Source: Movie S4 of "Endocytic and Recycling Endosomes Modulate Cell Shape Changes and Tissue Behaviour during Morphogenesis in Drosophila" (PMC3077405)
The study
The authors block endocytosis (dominant negative Rab5) or recycling (dominant negative Rab11) in one or both of two neighbouring tissues of the embryo, the epidermis and the amnioserosa, and follow cell shape and tissue behaviour during dorsal closure, a late step of embryo morphogenesis.

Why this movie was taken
It is the wild-type reference for movies in which the dominant negatives are expressed in epidermal stripes. The embryo (mounted at stage 13) carries ubi-DE-CadherinGFP, used as an apical membrane marker in all cells; no dominant negative is expressed. Single grey-scale panel, dorsal side imaged on a laser-scanning confocal at 24°C. The methods give about 50 planes 1 µm apart every 2 min; the file has 147 frames and the last is stamped 140 min, so the true frame interval is unsure. The first frame has no clock. Scale bar 50 µm. Tissues and embryo axes are not labelled in the first and last frames.

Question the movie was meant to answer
How do the cells and the boundary between the two tissues behave over time in an unperturbed embryo?

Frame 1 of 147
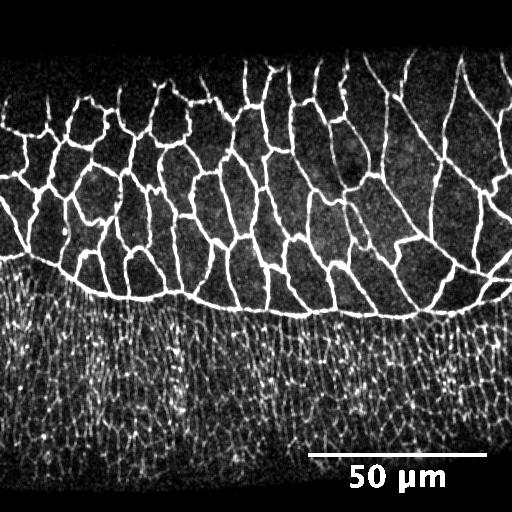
The embryo is in dorsal closure, when two flanks of epidermis are drawn together over the amnioserosa, the thin epithelium covering the dorsal gap. DE-cadherin-GFP marks the adherens junctions that join cells within and between these tissues, so it outlines apical shape but does not show myosin or forces directly. From other work, amnioserosa cells pulse and then constrict apically, a supracellular actomyosin cable tightens along the epidermal leading edge, and the flanks zip together at the canthi. Junctions must be remodelled as cells change shape, which is why the study blocks Rab5-dependent endocytosis or Rab11-dependent recycling; this unperturbed embryo sets the baseline.

Closure is still at a fairly early stage. The amnioserosa cells keep broad apices, typically about 150 µm², and those toward one end are 30–37 µm long; only one epidermal flank is in view. Some of their junctions are straight and others wavy, suggesting uneven tension or spare junction length. The epidermal cells are only a few micrometres wide, and those near the boundary are already stretched toward the amnioserosa, while cells farther ventrally are less elongated. Epidermal cadherin is brighter in stripes repeating about every 24 µm, probably a segmental pattern, so stripes exist here without any striped transgene. The interface between the tissues is a continuous, cadherin-rich, gently bowed line with shallow scallops, consistent with a leading edge already under some tension.

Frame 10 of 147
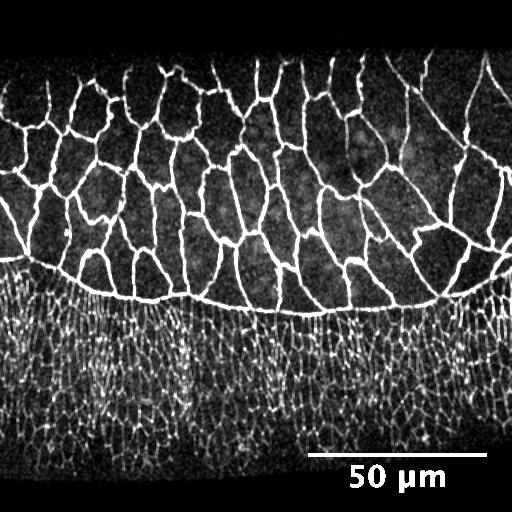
The two tissues are still deforming together, and net closure has barely begun. Between one end of the imaged region and the other, both the amnioserosa and the boundary lengthen by about 4–5%. Cells at one end stay nearly in place, while those at the other move about 6 µm, dragging their neighbours progressively. Such a graded displacement is not simple stage drift; probably the tissue is being stretched along the embryo's long axis, although embryo rolling or curvature could contribute.

At the moving end the boundary shifts dorsally by about 4 µm, but the amnioserosa cells above it shift equally. The tissue between them has therefore not shortened, so this is not yet apical constriction drawing the epidermis in.

The amnioserosa cells keep the same neighbours and broad apices; tracked cells even gain about 7% in area. One very small, finger-shaped cell wedged between broad neighbours becomes slightly shorter and wider, so its shape relaxes while the sheet around it is stretched. The cadherin-rich boundary stays continuous, so the tissues remain mechanically coupled.

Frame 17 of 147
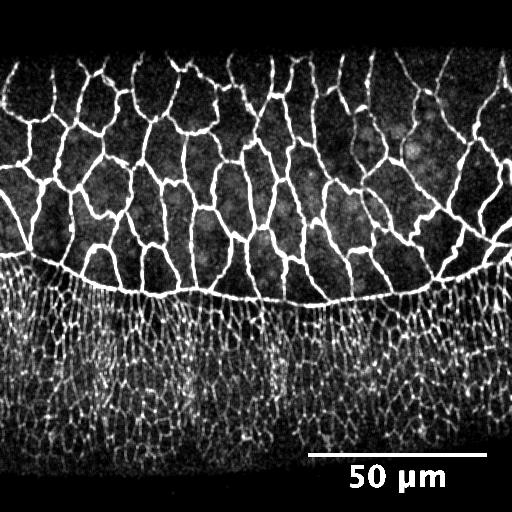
The amnioserosa cells now change apical area individually, and the tissue begins to shorten toward the dorsal side, though only regionally. Neighbours act out of phase: one broad dorsal cell widens by roughly 2 µm as the cell beside it narrows by a similar amount. Toward the end that moved earlier, a small cell contracts in width and height, mostly late in the interval. Several nearby junctions, straight before, become bowed or wavy, so apices there are probably shrinking faster than junctional membrane is removed. This fits the asynchronous myosin-driven pulses known from other work, but one interval shows no full cycle.

The epidermal boundary advances about 2–4 µm, most at that end, while the most dorsal amnioserosa junctions there barely follow. The intervening tissue shortens by about 5%; at the opposite end it does not. Ventral epidermal cells shift dorsally too, so embryo rolling may contribute. The earlier lengthwise stretch now partly reverses, so it was not sustained elongation. The boundary remains continuous.

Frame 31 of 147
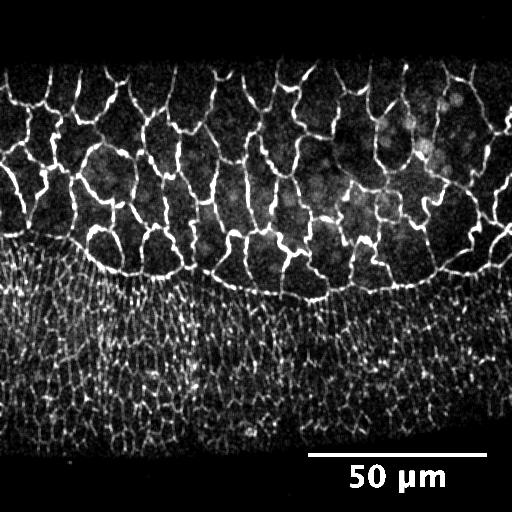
The whole flank now shifts unevenly, and the amnioserosa above it is sheared. At the end that stayed still earlier, the epidermal edge advances about 5–8 µm, but the ventral epidermis there rises about 6 µm too, so most of this is bulk movement or rolling. The edge gains only 1–3 µm elsewhere. The first rows of amnioserosa shorten by roughly 10–15% where the edge rises most and hardly at all near the middle.

At the other end, dorsal amnioserosa cells slide about 7–10 µm lengthwise while cells nearer the boundary move half as far or less and the epidermis hardly moves. The lengthwise stretch therefore resumes, but only dorsally, perhaps because tissue outside the view is pulling.

Neighbouring amnioserosa cells still exchange area. One cell shrinks into a star shape while the cell between it and the boundary expands dorsally, and the junction they share stays zigzagged. The small finger-shaped cell beside them becomes a compact square. Wavy junctions are now widespread although average cell area hardly falls, so they reflect local contractions more than net constriction.

The boundary becomes more scalloped, with a notch pulled dorsally where amnioserosa junctions meet it, so local pulling probably varies along the edge more than any smoothing by cable tension. Its patchier cadherin signal may partly reflect focus.

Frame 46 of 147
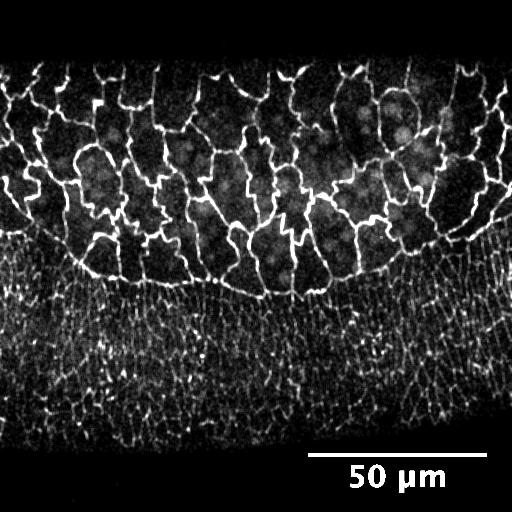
Closure becomes strongly asymmetric along the embryo. Toward the end where the boundary curves dorsally, the epidermal edge advances about 8–10 µm, outpacing the amnioserosa junctions above it, so the intervening tissue shortens by roughly 10–13%. Elsewhere the edge stays put or slips 1–4 µm ventrally while central amnioserosa junctions rise about 3 µm, so the tissue there re-lengthens by about 5–10%. Closure thus pauses or partly reverses locally. Slight embryo tilt may exaggerate the contrast but cannot explain shortening and lengthening side by side.

The star-shaped amnioserosa cell now re-expands while the cell between it and the boundary shrinks, reversing their earlier exchange. This supports genuine apical pulsing. A broad neighbour's zigzag side straightens as that cell expands, so slack can be pulled taut as well as removed. Conversely, initially smooth junctions in the lagging region become deeply crenulated although cells there do not shrink overall, so folded outlines here do not require net constriction.

The earlier dorsal notch flattens and the advancing edge forms a smoother arc. The scalloping was therefore partly transient, and cable tension may now contribute more.

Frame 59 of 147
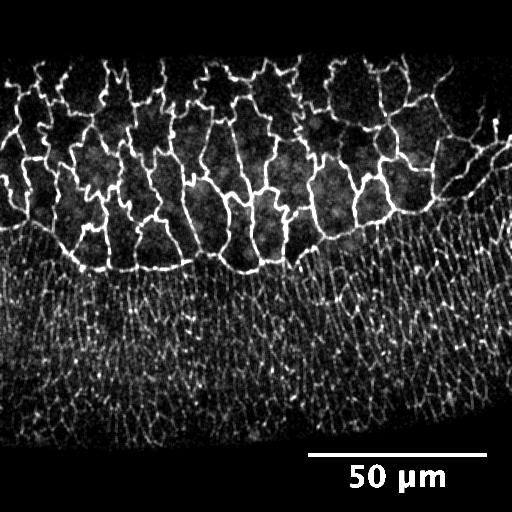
Closure now advances over nearly the whole visible edge, partly because the two tissues move dorsally together. The epidermal edge moves about 2 µm at the lagging end, 6–8 µm centrally and 10–14 µm toward the leading side, mostly late in the interval. Amnioserosa junctions above it move 4–8 µm on the leading side, so the tissue there shortens by roughly 10–18%. It shortens by 5–10% centrally and not at all at the lagging end. Ventral epidermis on the leading side rises about 7 µm, so rolling or bulk movement supplies around half of the advance there and the flank between stretches.

Pulsing is now clearer: near the leading side one amnioserosa cell crumples, re-expands with smoother junctions, then contracts strongly beside another shrinking cell. Crenulation is also reversible in the lagging region, where one boundary cell smooths as it widens while a rounded cell turns star-shaped. Wavy junctions therefore partly store slack rather than merely await endocytosis.

A boundary cell contracts to a wedge where the edge forms a sharp step, probably reflecting locally uneven pulling. Epidermal cells look longer and more aligned, consistent with this graded stretch.

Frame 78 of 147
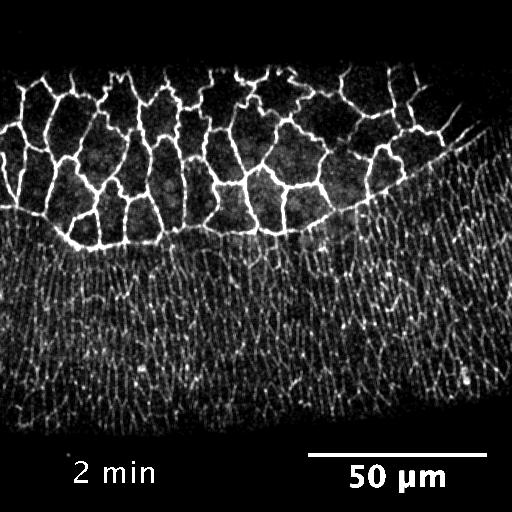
Closure now comes mainly from real shortening of the central and leading amnioserosa. The central epidermal edge advances 7–10 µm while junctions two cell rows further dorsal shift about 2–4 µm ventrally, so the tissue between them shortens by roughly 25–30%; the narrower strip on the leading side shortens at least as much. Whole-embryo rolling cannot produce that convergence. The far lagging side shortens by only a few percent although its edge advances 4–6 µm, so bulk movement still contributes there.

Amnioserosa cells keep pulsing as the tissue shrinks: one contracts and re-expands repeatedly, ending smaller. Cells followed throughout lose about 15% of both area and dorsoventral height but keep their width, the first clear net constriction. Near the boundary, zigzag junctions straighten although the cells are shorter. Stretch alone fits poorly, so excess junction has probably been removed, plausibly by endocytosis; more dorsal cells stay crenulated.

The contracted wedge cell re-expands early and its step disappears, so it was a pulse. The leading side of the edge straightens, consistent with cable tension, and the corner amnioserosa cells narrow to slits.

The clock reads 0 min one frame earlier and 2 min now, and 140 min at the end implies 2 min per frame, making this interval about 38 min if earlier spacing matches.

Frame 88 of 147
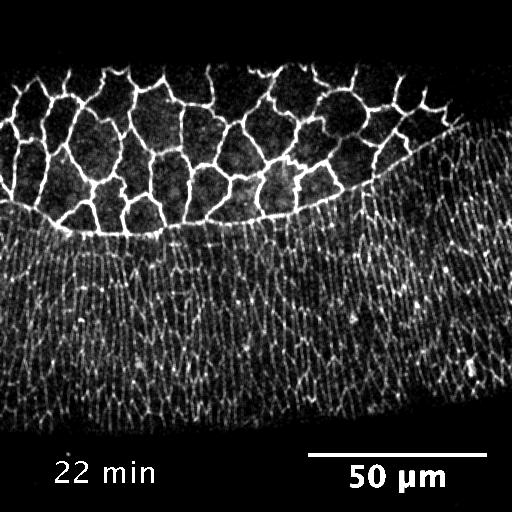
Closure keeps progressing through shortening of the amnioserosa, now concentrated between the middle and the leading side. The edge there advances about 4–7 µm in 20 min, while junctions two cell rows dorsal stay nearly still, so the tissue between shortens by roughly 20%. The lagging side shortens by only a few percent.

One broad pentagonal amnioserosa cell supplies much of this: it shrinks from about 8 min, crumples by 18 min and stays at about half its area. Just ventral to it, a straight junction between two boundary cells turns deeply crenulated between 12 and 16 min. This weakens the earlier inference that straightening there meant lasting membrane removal. Dorsal star-shaped cells meanwhile re-expand and smooth out, so local contraction remains partly reversible.

The central dorsal notch and neighbouring bulge merge into one smooth arc by about 16–18 min, and the epidermal cells behind it become narrower and better aligned. Cable tension probably evens out the edge, helped by more uniform amnioserosa pull; sharper focus may exaggerate the alignment.

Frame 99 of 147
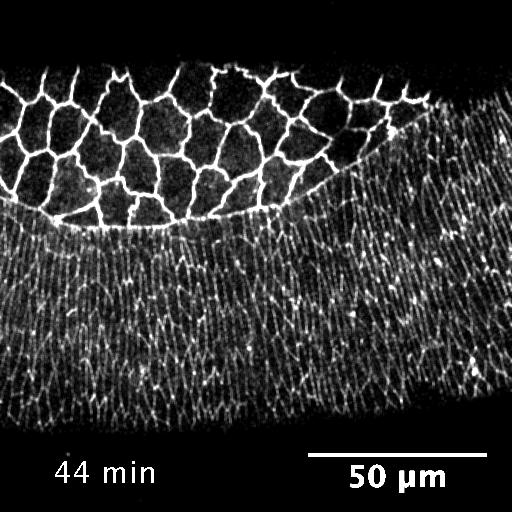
Closure now draws on amnioserosa shortening along most of the visible boundary. The lagging side, previously almost passive, shortens by roughly 15%, mostly after 36 min: its edge advances about 2 µm while junctions farther dorsal move 3–5 µm ventrally. Whole-embryo rolling cannot explain that convergence.

The leading side remains fastest. Its edge advances 6–9 µm, the tissue dorsal to it shortens by about 20%, and the boundary cells there narrow further. Amnioserosa cells near this corner also move about 5 µm toward the middle, so the tissue is being drawn in lengthwise too. A bright ventral epidermal patch hardly moves, suggesting that the epidermis stretches to follow.

Pulsing persists: one broad cell on the lagging side shrinks by 26 min, recovers by 30 min, then ends smaller, as if ratcheting. The deeply crenulated junction between two boundary cells straightens by 44 min without clearly lengthening, so surplus junction was probably removed, although tilting could hide some. A wedge cell on the lagging edge flattens along the smooth boundary.

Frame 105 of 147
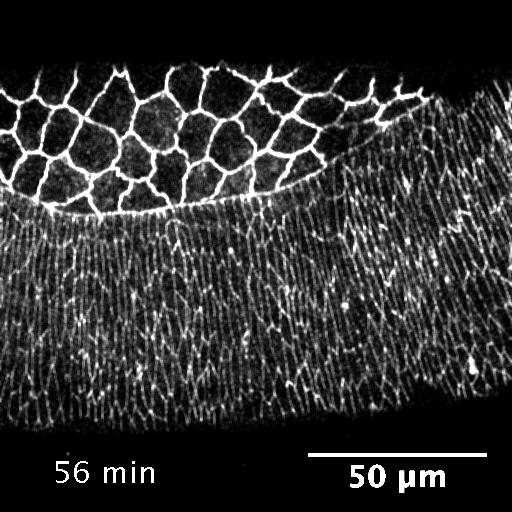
The amnioserosa now shortens along the whole visible boundary, and the lagging side is catching up. In 12 min the epidermal edge advances steadily, by about 3 µm on the lagging side and 4–5 µm centrally. Junctions two or three rows farther dorsal shift by less than 1 µm, so the tissue between shortens by roughly 10–15%. The ventral epidermis hardly moves, consistent with further stretching of its cells.

Pulses still ride on this smooth advance: a central boundary cell expands and smooths by 48–50 min, then crumples to well below its peak area by 54–56 min. The edge beside it stays smooth, so cable tension and coupling between cells probably average out individual pulses. A crenulated side of a broad dorsal cell becomes straight, again without showing whether membrane was removed or pulled taut.

Near the leading corner, amnioserosa cells flatten into slits and their cadherin outlines dim, perhaps because they are tilting or sinking beneath the epidermis, or leaving focus.

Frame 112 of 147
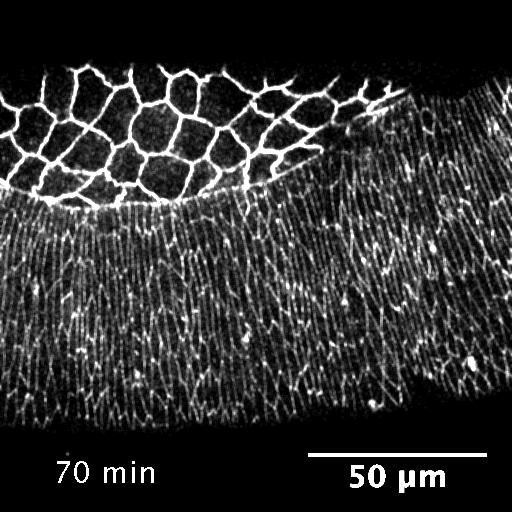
The amnioserosa keeps shortening, with its two sides now converging. In 14 min the epidermal edge advances about 2 µm on the lagging side and centrally, and nearly 5 µm toward the leading corner. Amnioserosa junctions farther dorsal shift about 2 µm ventrally on the lagging side and centrally. The tissue between therefore shortens by roughly 15–25%, while the ventral epidermis hardly moves.

Individual cells still pulse. The central boundary cell that had crumpled re-expands by 60 min and stays broad, while its neighbour on the lagging side shrinks to a small triangle and other boundary cells flatten. Tissue shortening thus sums unequal, partly reversible contractions. A vertex where four amnioserosa cells meet persists throughout, so cell shrinkage rather than neighbour exchange explains the shortening there.

The corner retracts about 6 µm toward the middle. Zipping could do this, but so could the sloping edge rising a few micrometres past the imaging limit, which the corner touches, and the opposite flank is unseen. Beside it, the edge outline breaks up and junctions become bunched, perhaps because amnioserosa cells tilt or sink beneath the epidermis, or leave focus.

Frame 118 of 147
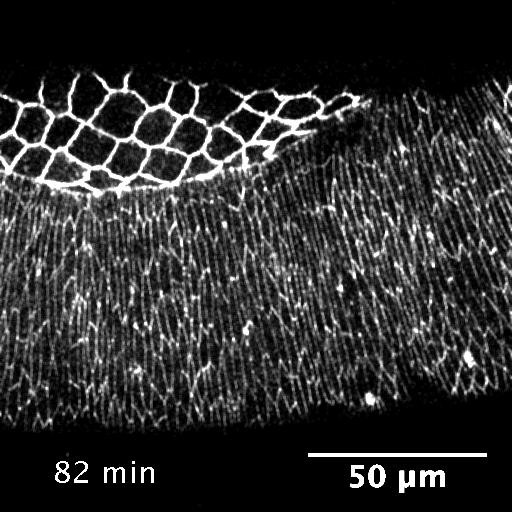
Closure speeds up over these 12 min. The epidermal edge advances about 4–6 µm along most of its length, while the ventral epidermis shifts dorsally only about 1.5 µm. Most of the advance is therefore relative to that tissue, consistent with continued epidermal stretching. Amnioserosa junctions two rows dorsal move 1 µm or less, and those farther dorsal move 1–2 µm ventrally. The tissue between shortens by roughly 10–20%, slightly more toward the corner.

Individual cells still trade area: a broad central boundary cell flattens by about a quarter, mostly late, as its crumpled neighbour widens and smooths and a more dorsal cell expands. The four-cell vertex persists, so the shortening there still needs no neighbour exchange.

The leading corner retracts about 10 µm, whereas a nearby amnioserosa cell moves only about 3 µm the same way, and the outermost small cell is no longer resolved. At the same time the dorsal limit of visible amnioserosa recedes 3–5 µm ventrally, while the epidermis beyond the corner stays visible as far as before. The amnioserosa surface is therefore probably dipping below the imaged depth, by sinking or local tilt, which explains the corner's retreat at least as well as zipping.

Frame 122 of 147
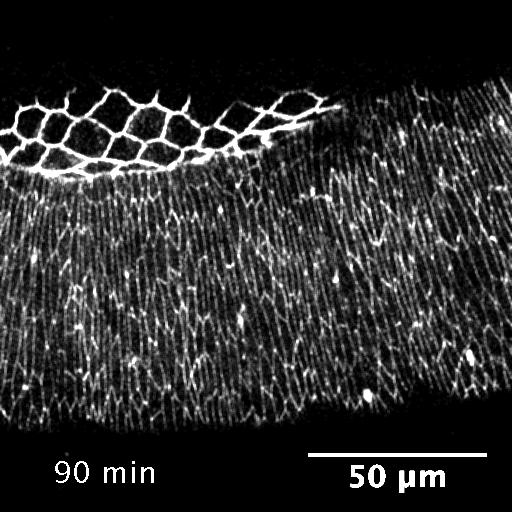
Closure accelerates again, with the edge advancing about 4–5 µm centrally in 8 min but only about 2 µm at the lagging end. Central amnioserosa junctions farther dorsal move 1 µm or less, so the tissue between shortens by roughly 15%. Epidermal displacement falls from about 4 µm near the edge to about 1 µm in the ventral bright patches, strengthening the case for graded epidermal stretching.

Much of the shortening occurs in the boundary amnioserosa cells, several of which flatten into slits along the smooth edge. Nearer the corner, a second-row cell loses about a third of its height. Area exchange continues: one central cell shrinks by 88 min and re-expands by 90 min, as its neighbour contracts.

The corner retracts about 8 µm while the adjacent large cell hardly moves, and the outermost cell collapses to a line. The dorsal limit of visible amnioserosa recedes another 2–4 µm over the same minutes, whereas the epidermal limit beyond the corner stays put. Amnioserosa cells dipping below the imaged planes, by sinking or local tilt, therefore explain both the fading dorsal outlines and the moving corner; zipping is not needed.

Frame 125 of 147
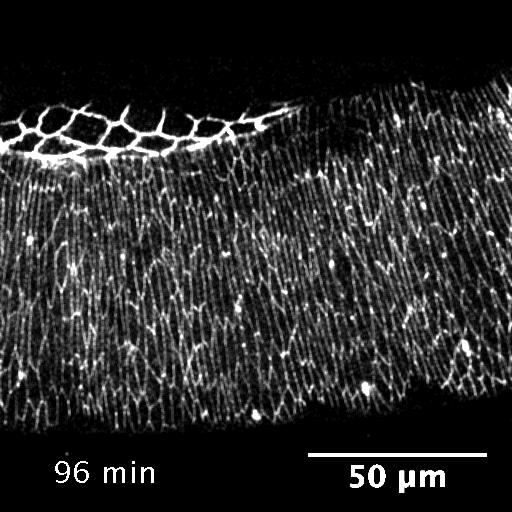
Closure continues by true shortening of the amnioserosa, but bulk dorsal movement now contributes more than in the last interval. The central epidermal edge advances about 4–5 µm in 6 min, mostly after 92 min, while junctions two rows dorsal move only about 2 µm the same way, so the tissue between shortens by roughly 20%. Ventral epidermal patches also rise 2–3 µm and another enters view, which suggests rolling. Patches nearer the edge move 4–5 µm, consistent with graded epidermal stretch.

Boundary amnioserosa cells flatten together with little sign of re-expansion. At the lagging side, slits collapse into thick, then broken cadherin patches, probably junctions crowded together as cells tuck beneath the epidermis.

The visible corner retracts about 12 µm, yet a bright junction cluster beside it moves only about 2 µm lengthwise, so the cells are not shifting bodily. Dorsal amnioserosa outlines vanish as well, the visible limit receding 3–5 µm while the epidermal limit beyond the corner stays where it was. The amnioserosa surface is therefore probably dropping out of the imaged depth, by sinking or local tilt, and the corner simply follows where the edge leaves view.

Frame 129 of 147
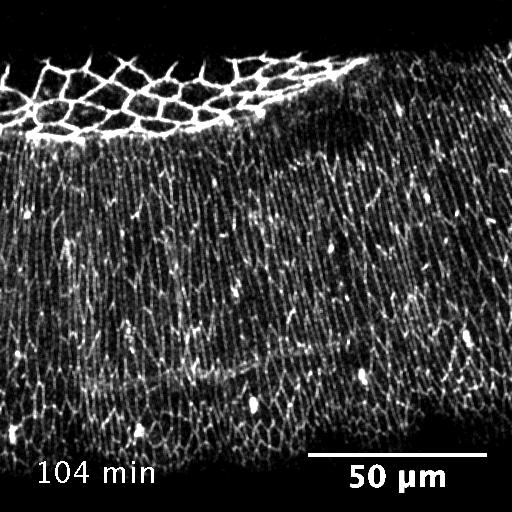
The amnioserosa is still a connected, multi-row epithelium. Its visible strip thins to about one row by 102 min, then three or four rows return by 104 min, as does more ventral epidermis. Tissue cannot regrow this way, so the stack was evidently refocused or deepened. Before that, the amnioserosa limit recedes 5–6 µm while the epidermal limit beyond the corner holds still, so those rows had dipped below the imaged planes rather than been lost from the tissue.

Underneath, closure continues. The central edge advances about 5–7 µm in 8 min, while ventral epidermal patches rise about 3 µm, so rolling or bulk movement contributes alongside epidermal stretch. One central boundary cell loses roughly a third of its height, supporting true apical shortening.

Toward the recovered corner, amnioserosa cells form progressively narrower slits but keep continuous junctions with the edge. Ventral epidermal cells remain compact, whereas those near the edge are long and aligned, consistent with graded stretching. A faint lengthwise line appears in the ventral flank only with the deeper stack, so it probably lies beneath the epidermis.

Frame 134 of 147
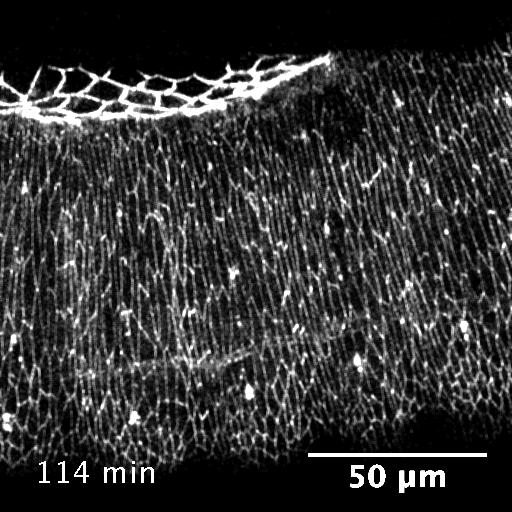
Dorsal movement of the whole flank now accounts for more than half of the edge's advance, while the amnioserosa keeps shortening. Over 10 min the epidermal edge moves steadily by about 5 µm along most of its length. Ventral epidermal patches rise about 3–4 µm and those midway about 5 µm, so rolling or bulk displacement probably carries both tissues, leaving only slight extra epidermal stretch.

Amnioserosa junctions two to three rows dorsal rise only about 2 µm, so the tissue between them and the edge shortens by roughly 25–30%. Several first- and second-row cells lose about a third of their dorsoventral height and the boundary row flattens to slits. I see no clear re-expansion, suggesting that sustained constriction now outweighs pulsing, although ten minutes is short.

The visible corner retracts about 10 µm, but a sloping edge rising 5 µm past the imaging limit would produce just that, so this retreat says little about zipping; the true canthus may lie out of view.

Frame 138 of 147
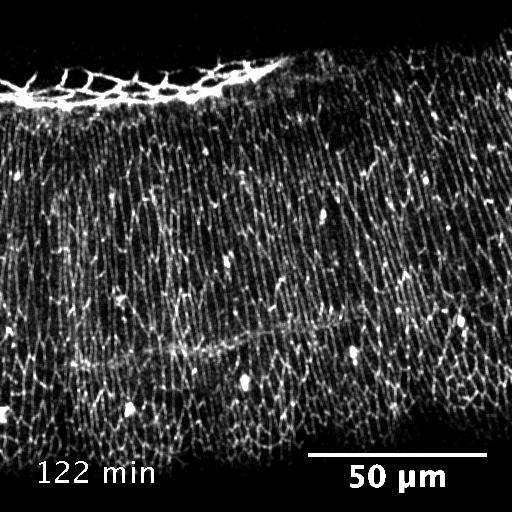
The amnioserosa still appears to be shortening, although rolling now makes the amount hard to measure. In 8 min the epidermal edge rises about 4 µm, while amnioserosa junctions two to three rows farther dorsal rise only about 2 µm. The tissue between looks a fifth to a third shorter. Part of that loss could be foreshortening, as the curved surface turns away toward the imaging limit.

Epidermal patches rise about 2–3 µm ventrally and 4 µm near the edge, consistent with graded stretch on top of bulk movement. A faint line in the ventral flank, probably a deeper tracheal branch, rises about 2–3 µm with them, which favours rolling over sliding of the epidermal sheet alone.

First-row amnioserosa cells become nearly closed slits and second-row cells flatten without clear re-expansion, so sustained constriction still seems to dominate. The cells keep continuous outlines, and cadherin looks thicker along the edge, probably because their junctions are crowding together there.

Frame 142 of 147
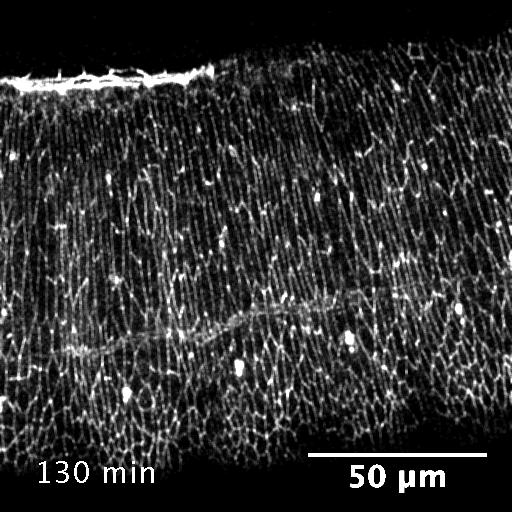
The flank now moves dorsally almost as one unit, so rolling or bulk displacement explains most of the advance. Over 8 min the central epidermal edge rises steadily by about 4.5–5 µm. Bright epidermal patches rise almost as much, about 4–4.5 µm ventrally and 5 µm midway, and so does the probable tracheal branch. More compact ventral cells also enter view. This interval therefore adds little evidence for further epidermal stretching, although the dorsal cells remain long and aligned.

The amnioserosa still appears to narrow: junctions just beyond the first rows rise only about 2–2.5 µm, while the cells ventral to them merge into a thick cadherin-rich band with few open apices. Lengthwise spacing of neighbouring junctions hardly changes, so the loss is almost purely dorsoventral. Either directional constriction against the edge or foreshortening as the surface tilts would produce this. The visible corner's roughly 20 µm retreat likewise fits a sloping edge passing the imaging limit and does not demonstrate zipping.

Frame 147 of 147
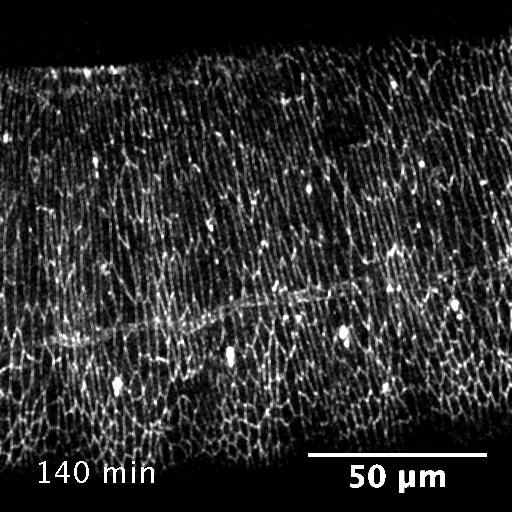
The flank carries its leading edge dorsally past the imaging limit, so the last amnioserosa leaves view, but closure itself is not seen to finish. By 138 min the crowded band of amnioserosa junctions has shortened from both ends. It breaks into faint patches at 140 min, still bordering intact epidermis. Because the band runs into the limit and no opposite flank or seam appears, sinking, final constriction and simple loss from view cannot be separated.

The movement is uneven. Beside the remaining amnioserosa, the edge and the epidermis midway down the flank rise about 4–5 µm and ventral patches about 2.5–3 µm. Toward the other end of the view, most epidermis rises only about 1–2 µm. The embryo therefore probably tilts or rolls, with modest epidermal stretch possible beneath.

Epidermal cells near the edge stay long, narrow and aligned, while ventral cells remain compact. The unperturbed baseline is thus sustained epidermal elongation and a boundary that smooths without visible tearing.

